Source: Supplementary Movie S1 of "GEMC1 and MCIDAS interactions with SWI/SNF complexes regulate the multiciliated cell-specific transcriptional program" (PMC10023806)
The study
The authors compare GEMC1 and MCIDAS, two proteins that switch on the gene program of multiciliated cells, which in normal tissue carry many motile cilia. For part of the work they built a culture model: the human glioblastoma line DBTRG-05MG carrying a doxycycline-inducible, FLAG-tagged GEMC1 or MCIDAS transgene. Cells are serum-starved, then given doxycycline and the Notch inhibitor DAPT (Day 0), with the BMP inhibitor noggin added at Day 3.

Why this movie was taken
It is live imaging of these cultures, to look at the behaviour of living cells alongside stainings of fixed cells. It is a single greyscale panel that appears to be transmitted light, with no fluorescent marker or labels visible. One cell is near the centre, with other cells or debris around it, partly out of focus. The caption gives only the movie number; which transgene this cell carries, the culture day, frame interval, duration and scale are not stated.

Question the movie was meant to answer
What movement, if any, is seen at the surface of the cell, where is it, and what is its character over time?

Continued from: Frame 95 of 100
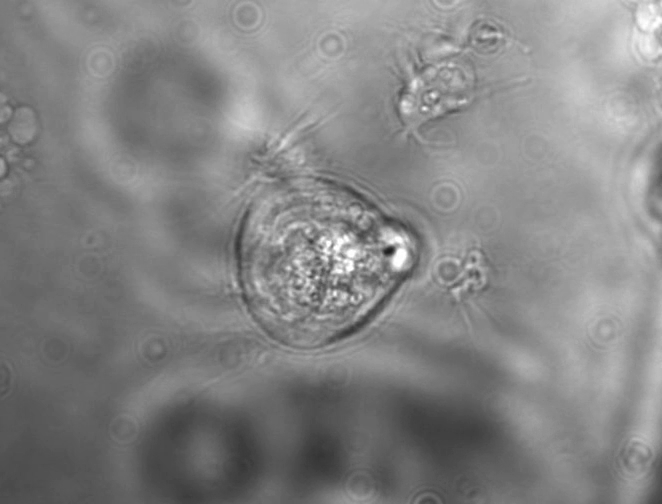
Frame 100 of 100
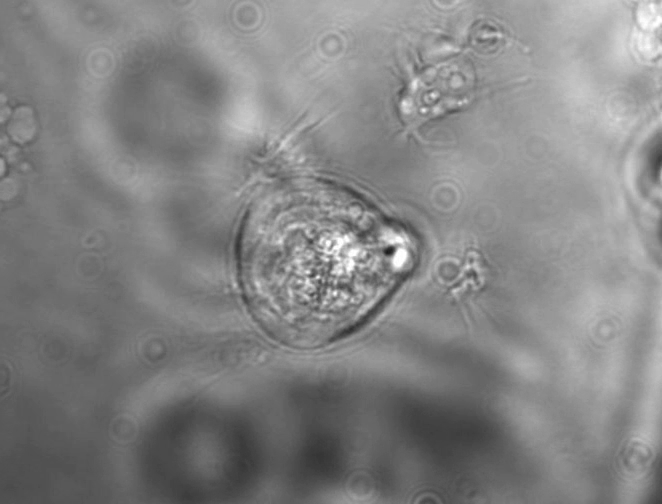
The central cell keeps its body still while its shoulder hairs stretch out and lean a few degrees further toward the tapered tip. The hairs look straighter and longer by the end, and the thin strand on the other side of their base stays folded down toward the opposite flank. The strands beyond the tip continue to change outline. Focus is constant, so these are slow movements of the cell's fringe. The margin and tip knob hold position.

The loose neighbour beside the tip is turning again. Its dark body slides along the edge toward the separate patch and protrudes further inward, with a lower flank following. A lobed cluster rolling or rocking in weak flow would do this; its own activity is not excluded.

Over the whole movie, then, the surface movement is a slow, one-way sweep of the shoulder hairs at steady focus, fast at first and then settling, with no rhythmic stroke. Its smoothness makes undersampled beating unlikely for these hairs. Remodelling filopodia or fibres left by a retracting process fit best, and immotile cilia that are carried passively remain possible; without a ciliary marker, the movie cannot decide.

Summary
GEMC1 and MCIDAS work with E2F4/5 and DP1 to switch on the multiciliated-cell program (PMC6098136). In normal tissue, many centrioles then dock as basal bodies and grow axonemes, which beat when dynein slides their microtubules. This unlabelled movie shows a rounded, granule-packed glioblastoma cell; its transgene and how far it has gone down that path are unknown.

Focus steps at frames 8, 11, 12 and 19 to 21, then stays steady. Even before that, strands beside the flank opposite the tip reshape slowly. From about frame 24, hairs emerge at the shoulder. The lower group sweeps by about 40° toward the tip and cell surface between frames 36 and 74; the upper group tilts by about 20° between 38 and 100. The fan then settles, and some hairs look longer by 100. The strands beyond the tip fold from forked pieces into a compact loop. The margin and knob neither bleb nor ruffle. A loose neighbour turns, withdraws by 80, returns by 85 and turns again by 100. Between 82 and 94 a very blurred body, probably a floating cell, crosses the field.

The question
Movement is seen at the cell's fringe: the shoulder hairs, the flank bundle and the strands beyond the tip. It is slow, smooth and irregular, and the main sweep runs one way, fastest from about frame 33 to 55. The attached patch's spikes stay fixed and sharp, so the movement is real and not refocusing. No rhythm is found, and the continuity between frames makes undersampled beating unlikely for the hairs that are resolved. Ependymal cilia in rat brain slices beat at tens of cycles per second (PMC3555703); nothing here can be recognised as that. Thinner cilia, or cilia out of focus, could be missed. The behaviour fits remodelling filopodia or retraction fibres best, with passively carried, immotile cilia still possible.

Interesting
First, the shoulder fan folds down on both sides. While the hairs sweep toward the tip, a strand on the other side of the base folds toward the opposite flank by about 35° between frames 53 and 95. Opposite senses fit a process flattening or retracting better than uniform flow or a shared stroke. Confidence is moderate. Filming with membrane and F-actin labels, then staining the same cell for acetylated tubulin and centrin, would test it.

Second, the hairs do not yield when the floating body passes at roughly half a cell width per frame, which weakens passive bending as the cause of the earlier sweep. In other cells, filopodia sweep by twisting their actin shafts (PMC8960877). Confidence is moderate to low, since the body may drift far above the hairs. Blocking actin dynamics, and filming at 100 frames per second or faster, would separate filopodia from cilia.

Third, a rounded lobe on the cluster at the far edge enlarges from about frame 80 to 94 and then holds its size. Apoptotic blebbing or swelling under serum starvation is possible, as is a lobe rolling into view. Confidence is low; annexin V, a viability dye and uninduced controls would test it.

